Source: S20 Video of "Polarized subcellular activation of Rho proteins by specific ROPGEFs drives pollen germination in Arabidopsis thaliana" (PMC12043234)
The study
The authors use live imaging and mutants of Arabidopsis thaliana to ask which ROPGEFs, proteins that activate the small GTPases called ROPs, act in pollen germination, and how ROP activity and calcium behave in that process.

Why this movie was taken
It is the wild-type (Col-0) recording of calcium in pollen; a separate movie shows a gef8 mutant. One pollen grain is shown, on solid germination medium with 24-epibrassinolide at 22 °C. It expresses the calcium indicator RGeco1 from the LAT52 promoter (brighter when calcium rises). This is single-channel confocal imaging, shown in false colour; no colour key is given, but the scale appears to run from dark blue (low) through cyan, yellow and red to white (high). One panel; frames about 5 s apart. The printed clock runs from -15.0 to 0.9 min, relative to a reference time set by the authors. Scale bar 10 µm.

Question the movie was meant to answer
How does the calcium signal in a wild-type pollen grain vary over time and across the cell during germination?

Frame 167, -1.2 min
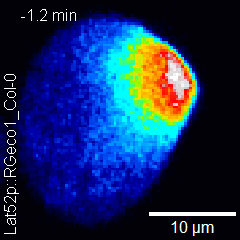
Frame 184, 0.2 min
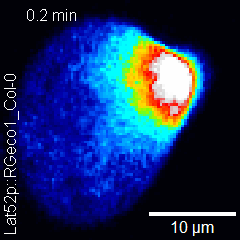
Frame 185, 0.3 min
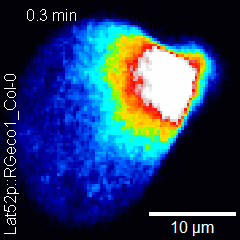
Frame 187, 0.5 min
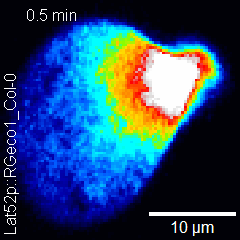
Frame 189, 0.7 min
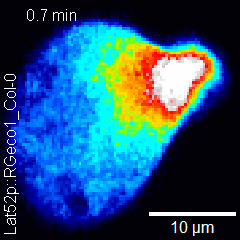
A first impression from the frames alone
Calcium leaks deeper into the cytoplasm before the wall gives way, even when the flank is only moderately active. Frames: from -1.4 min the mid-grain RGeco1 signal rises, and it stays raised at -0.5 and 0.0 min although the flank has fallen well below its -1.2 min peak. At a similar flank level earlier (-5.5, -4.6 min), the raised zone ends closer to the cortex and mid-grain is darker. No bulge is visible yet. Inference: confinement of the local signal begins to fail about a minute before breakout, through overloaded pumps or buffers, added store release, or slow washout of the long -1.8 to -0.9 min load. The notes treat confinement as intact until after breakout. If it recurs, inward reach relative to flank level could predict breakout better than flank peak height, since earlier large peaks produced no bulge.

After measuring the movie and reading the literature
Calcium lingers inside pollen before breakout
In one wild-type pollen grain the inside glows slightly brighter with calcium in the last minute before the tube breaks out, largely in one patch and after one unusually long pulse, and nothing here shows that it foretells breakout.

The cause cannot be settled here: one wild-type breakout, one gef8 breakout, no calcium-insensitive channel. The decisive test, many aligned wild-type grains, cannot be run.

The observation holds in 1 of 1 wild-type grain. At similar flank levels, mid-grain signal is 48.4 in the last 50 s against 41.7 +/- 2.0 in 23 earlier frames, and far-side signal 26.6 against 21.8. Much of the mid excess sits in one non-fading patch; without it the rise is 45.7 against 41.6 and overlaps earlier frames. Drift is at most 0.2 px and sampled flank saturation is negligible before breakout.

The interpretation, confinement failing as a forewarning, is not supported. The gradient is no longer than before: 5-6 µm in the last minute against 6-7 around the -5 min peak and about 9 at the start. Mid-grain was as bright at -13.7 min with a much weaker flank. The one gef8 grain broke out with a dark interior and no prior rise, and earlier had a very deep pulse that cleared in about 1.2 min without breakout. Deep reach was neither sufficient nor necessary in those cases.

The best explanation is residue of an unusually long pulse, about 50%. Its peak arrives 0.4-0.5 min later on the far side, far signal falls from -0.75 min, and the load over the preceding minute exceeded that of the -5 min pulse. A relation trained on -4.2 to -1.5 min predicts the final mid level to 0.3 units.

Several measurements go against it. Far signal stays 1.2-2.3 units above that prediction, and a model trained on -7.9 to -4.3 min leaves about 4 units in both zones. In rolling forecasts, none of 94 earlier far windows and 3% of 108 mid windows err so high over 19 frames, though windows overlap and the earlier relation was drifting down. Only the last of six pulses left a lasting far rise. A breakout-linked change therefore keeps about 18%, and a structural or optical change about 22%.

The source paper counts elevations at the germination site and names no onset. Its Fig 4H kymograph already plots this widening, the earlier deep phase and the mutant pulse, without comment in the passages read; S7 Fig has no interior traces. The nearest opened paper, PMC11136663, describes grain-wide calcium oscillations leading to protrusion. What remains new is only the flank-normalised interior level in one grain. Seen: a small, delayed, patchy rise. Untested: mechanism and generality.

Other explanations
1. Breakout-specific failure of confinement about a minute ahead (first reader). About 18%. For: forecast errors above are unusual and positive; the only wild-type breakout has it (1 of 1). Against: decay length is not longer; mid was 49.4 at -13.7 min with flank only 96 and no breakout; gef8 0 of 1, with mid 22.6-28 and mid/near falling from 0.61 to 0.50 before breakout.
2. Small structural or optical change: cytoplasm or organelle rearrangement, outline or focus change. About 22% as main cause. For: one non-fading patch carries much of the mid excess (+16 units there, +4 elsewhere), and the lower-right edge moved. Against: the far part is delayed and declines with the pulse. No reference channel.
3. Changed clearance or store release unrelated to breakout. About 8%. Not separable here.
4. Out-of-focus flank light. About 2%. Against: it would be instantaneous; far lags by about 0.4-0.5 min.

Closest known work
Nearest: PMC11136663 (opened), GCaMP6 in Arabidopsis pollen grains. Evenly distributed small oscillations, then several large ones propagating towards the aperture and leading to protrusion; total [Ca2+]i rises until about germination. Same: grain-wide calcium changes before protrusion. Differs: 30 s frames, direction towards the aperture, no inward reach relative to flank. Left as new: only the flank-normalised interior level in one grain.
PMC12043234 (source; opened): same grain, plotted in Fig 4H, spread not analysed.
PMC11712023 (opened): Ca2+ gradient concentrated at the contact site, one brief (<30 s) spike after hydration, and an R-GECO1 germination video (not seen). No flank-normalised interior level in the passages read.
PMC4404733 (opened): cytoplasm, vesicle and actin polarity; no calcium imaging in the passages read.
PMC6358865 (review; opened): nothing on inward spread in the passages read.
PMC2950844 (not opened; abstract): tip and shank ion model of pollen tubes.

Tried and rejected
- Rolling forecasts from 33-frame training windows: came out partly against the residue reading (far 0 of 94, mid 3% of 108 as high over 19 frames). Windows overlap and drift, so this is not a significance test. In gef8 the same test shows nothing before clock 0 (50-66% as high).
- Kernel from the gef8 pulse applied to wild type: poor fit (sd 5.7 mid), gains differ; not used as proof.
- Training on all frames before -2.1 min: sd 4.2; windows in training reach +10.6, larger than the late residual.
- Training on -7.9 to -2.1 min: +3.9 mid and +2.7 far at frames 175-182 against about +/-1.2 in training windows; evidence against the residue reading.
- Decay length as a predictor: rejected, it falls before breakout.
- Mid/flank ratio as a predictor: rejected, highest at -15 to -12 min in wild type and at about -6 min in gef8 when the flank is quiet.
- Left-edge drift: unusable because of the printed label.
- Non-calcium movies not opened; they cannot test calcium spread.

